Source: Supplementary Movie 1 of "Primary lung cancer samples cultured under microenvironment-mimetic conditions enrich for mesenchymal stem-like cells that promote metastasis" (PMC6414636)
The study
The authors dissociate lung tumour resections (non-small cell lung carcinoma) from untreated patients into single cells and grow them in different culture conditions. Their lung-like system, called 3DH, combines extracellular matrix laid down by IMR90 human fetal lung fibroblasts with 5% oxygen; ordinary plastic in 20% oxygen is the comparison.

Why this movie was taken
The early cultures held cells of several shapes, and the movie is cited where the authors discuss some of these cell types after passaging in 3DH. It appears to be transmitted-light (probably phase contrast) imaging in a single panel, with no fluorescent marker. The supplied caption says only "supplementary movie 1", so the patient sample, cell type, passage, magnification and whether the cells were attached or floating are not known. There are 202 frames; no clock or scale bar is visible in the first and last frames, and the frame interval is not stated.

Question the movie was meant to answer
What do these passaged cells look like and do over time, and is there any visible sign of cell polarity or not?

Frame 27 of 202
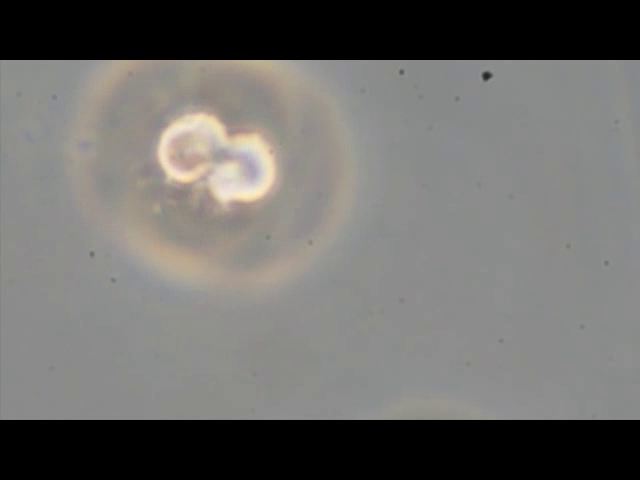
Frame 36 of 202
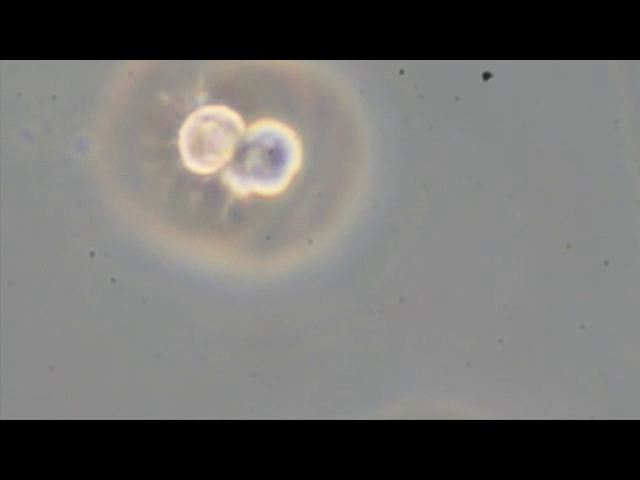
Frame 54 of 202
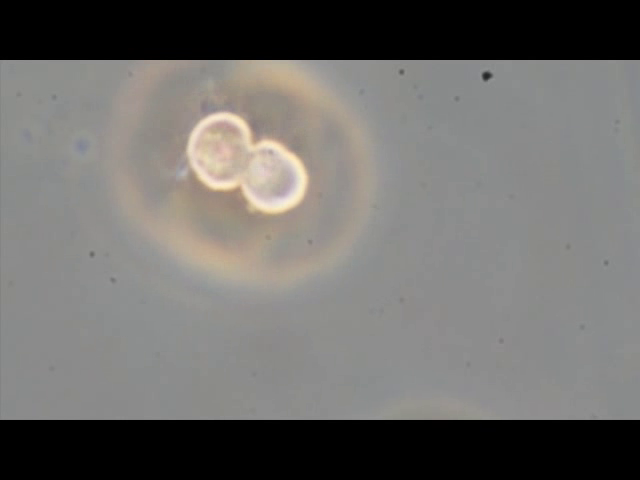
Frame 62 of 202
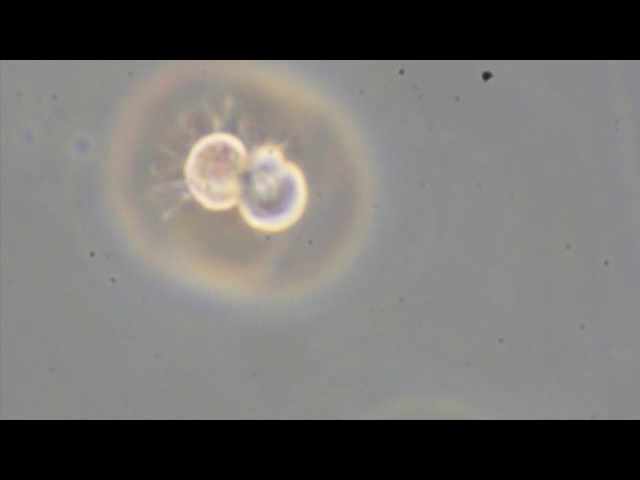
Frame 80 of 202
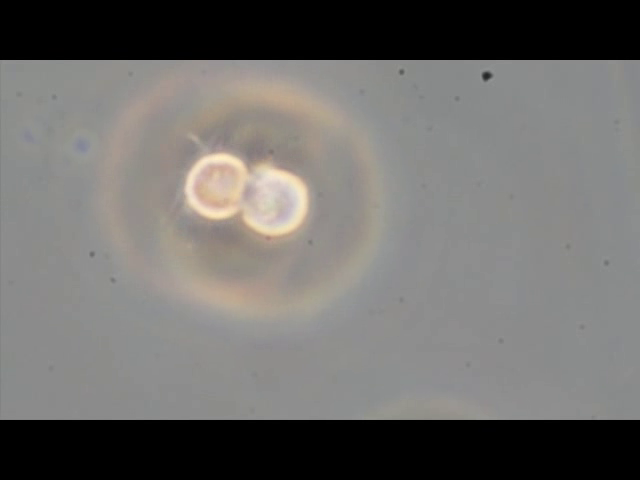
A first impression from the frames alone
The pair travels in steps locked to its roll: one advance toward the bare end per turn, then a pause and sideways slip. Seen: the left cell advances toward the pair's bare end in three bouts (about frames 23-46, 87-109 and 141-172), each about 0.6-0.7 cell diameter. Between bouts it stalls or falls back slightly (46-87, 110-138, 173-202). In the stalls, while the right cell's lobe is up or rolling out of profile, the pair mainly moves downward; in the advances, with the lobe mainly below, it moves forward and at first upward. The net shift per turn is similar in both complete cycles compared (46 to 109, and 109 to 172-173). The notes called this uneven drift and a final change to downward travel; that final leg looks like the stall phase of a repeating cycle. Inference: the thrust direction is fixed in the body and turns with it, giving a cycloid-like path. A steady medium current would not by itself switch direction with the roll phase. Net travel per turn is far less than a cell circumference, so this is not rolling without slip.

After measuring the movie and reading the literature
Ciliated cell pair swims a roll-locked corkscrew-like path
One floating pair of ciliated lung cells rolled about once every 63 frames, for about three turns, and wove from side to side once per roll while drifting forward, as a lopsided ciliated swimmer would.

The cause could not be tested here: there is one pair, one movie, and no beads, arrested cilia or calibrated depth. What can be tested is whether the path follows the roll, and it does.

Two joined, rounded cells float over a still background. Ciliary tufts stand on the left cell and on a lobe of the right cell, while the far right end is bare. The pair turns over every 63-64 frames, about three times. In 3 of 3 bouts the left cell moves right by 38-46 px, a little over half a cell diameter; in 3 of 3 intervals between and after them it makes no rightward gain and slides 41-49 px down the image. Look-alike frames from other turns predict the velocity with R2 0.82, against at most 0.43 in 500 shuffled paths. The defocus halo, which does not depend on the cell outline, traces the same path.

The description needs correcting. Much of the pause comes from measuring along image x. Along its mean drift the pair goes backward in only 4 of 186 usable frames and still advances during the stalls. The main motion is a sideways weave, about 82 degrees from the drift. The halo's radius swings once per turn about a quarter-cycle away from the weave, as a corkscrew would require if radius reports height; it may instead report roll. These features favour a body-fixed push that turns with the roll, which is the reader's idea, but thrust and the third dimension remain inferred.

Several results speak against a neat stepping cycle. The forward surge is clear in 2 of 3 bouts; the third (0.78 px/frame) hardly beats the second stall (0.72). Forward position fits a periodic curve poorly (R2 0.32). The first 23 frames make no headway, and prediction of x in frames 109-172 is weak in size (R2 0.26) though not in timing. The net step falls to 46 px and the heading turns by some 25 degrees in the last turn, so the final downward leg is not only a repeated stall.

The paper cites the movie once, for preserved polarity. None of its seven figures shows a swimming pair, nor does the supplement. Helical swimming with spin is known in simulated multiciliated spheres, the nearest match, and in ciliates; human airway spheroids loop or travel according to where their cilia lie. What remains new is one two-cell example from human lung tissue.

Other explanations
1. Thrust changed by nearness to the dish floor (true once-per-turn gait). For: forward speed is 2-3 fold higher in 2 of 3 bouts. Against: weak third surge; a slightly tilted helix gives the same. The fitted forward-speed peak falls about 48 deg from the halo-radius peak and about 42 deg from its rate-of-change peak (inference from a check phases), so the data do not choose. About 10%, perhaps together with the helix.
2. Medium current or stage drift. Specks still; the neighbouring halo shifts under 1 px for the first two-thirds, with later 2-5 px apparent shifts as this pair's halo nears that crop (cause inferred). A current would not reverse with the roll, but could add a constant part to the drift. About 4% as cause of the steps.
3. Outline bias from the lobe. The left cell and the halo centre give the same path. About 1%.
4. Chance wandering: rarely matched by shuffled steps; with three cycles the circular-shift test is only borderline for the across-drift velocity (p=0.055). About 3%.
5. Rolling on the floor: net 46-59 px per turn against a circumference of about 225 px excludes rolling without slip; rolling with slip about 2%.

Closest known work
Nearest: PMC8187229 (opened): simulated multiciliated spheres spin and generically swim on helices when the beat pattern is chiral. Same: multiciliated body, spin plus helix. Differs: simulation, single evenly ciliated sphere, usually thin stretched helices.
PMC8531007 (opened): Tetrahymena tracked in 3D; helix with body rolling appears as sinusoids 90 deg apart. Same kinematics; differs in organism and in measured depth and handedness.
PMC10811512 Anthrobots (opened): human airway ciliated spheroids go in loops or lines according to cilia distribution; many-celled, classed over 30 s periods; no roll-phase analysis in the passages read.
PMC11888266 AggreBots (opened): 'progressing spiral motion akin to a loop-de-loop', changed by asymmetric placement of cilia-defective parts; larger, in-plane rotation.
What is left as new: only the case, a roll-locked weave in one two-cell body from dissociated human lung tissue. Searches found no tracked two-cell case; they cover titles and abstracts only.

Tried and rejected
First mask left holes in the dark right cell; replaced by closed masks and two-disc fits. My earlier statement that the pair never goes backward held only for frames 32-170 in a heading smoothed over one turn; over the usable movie it goes backward along the mean drift in 4-7 of 186 frames, so it was withdrawn. The literal 'advance then pause' reading was dropped for a weave with an irregular surge. Principal components of appearance were too mixed for a clean phase. Rolling velocity against itself was uninformative. Handedness is not obtainable: the sign of the halo-height relation is unknown. Cell radii mostly vary twice per turn, so they were not used for height.

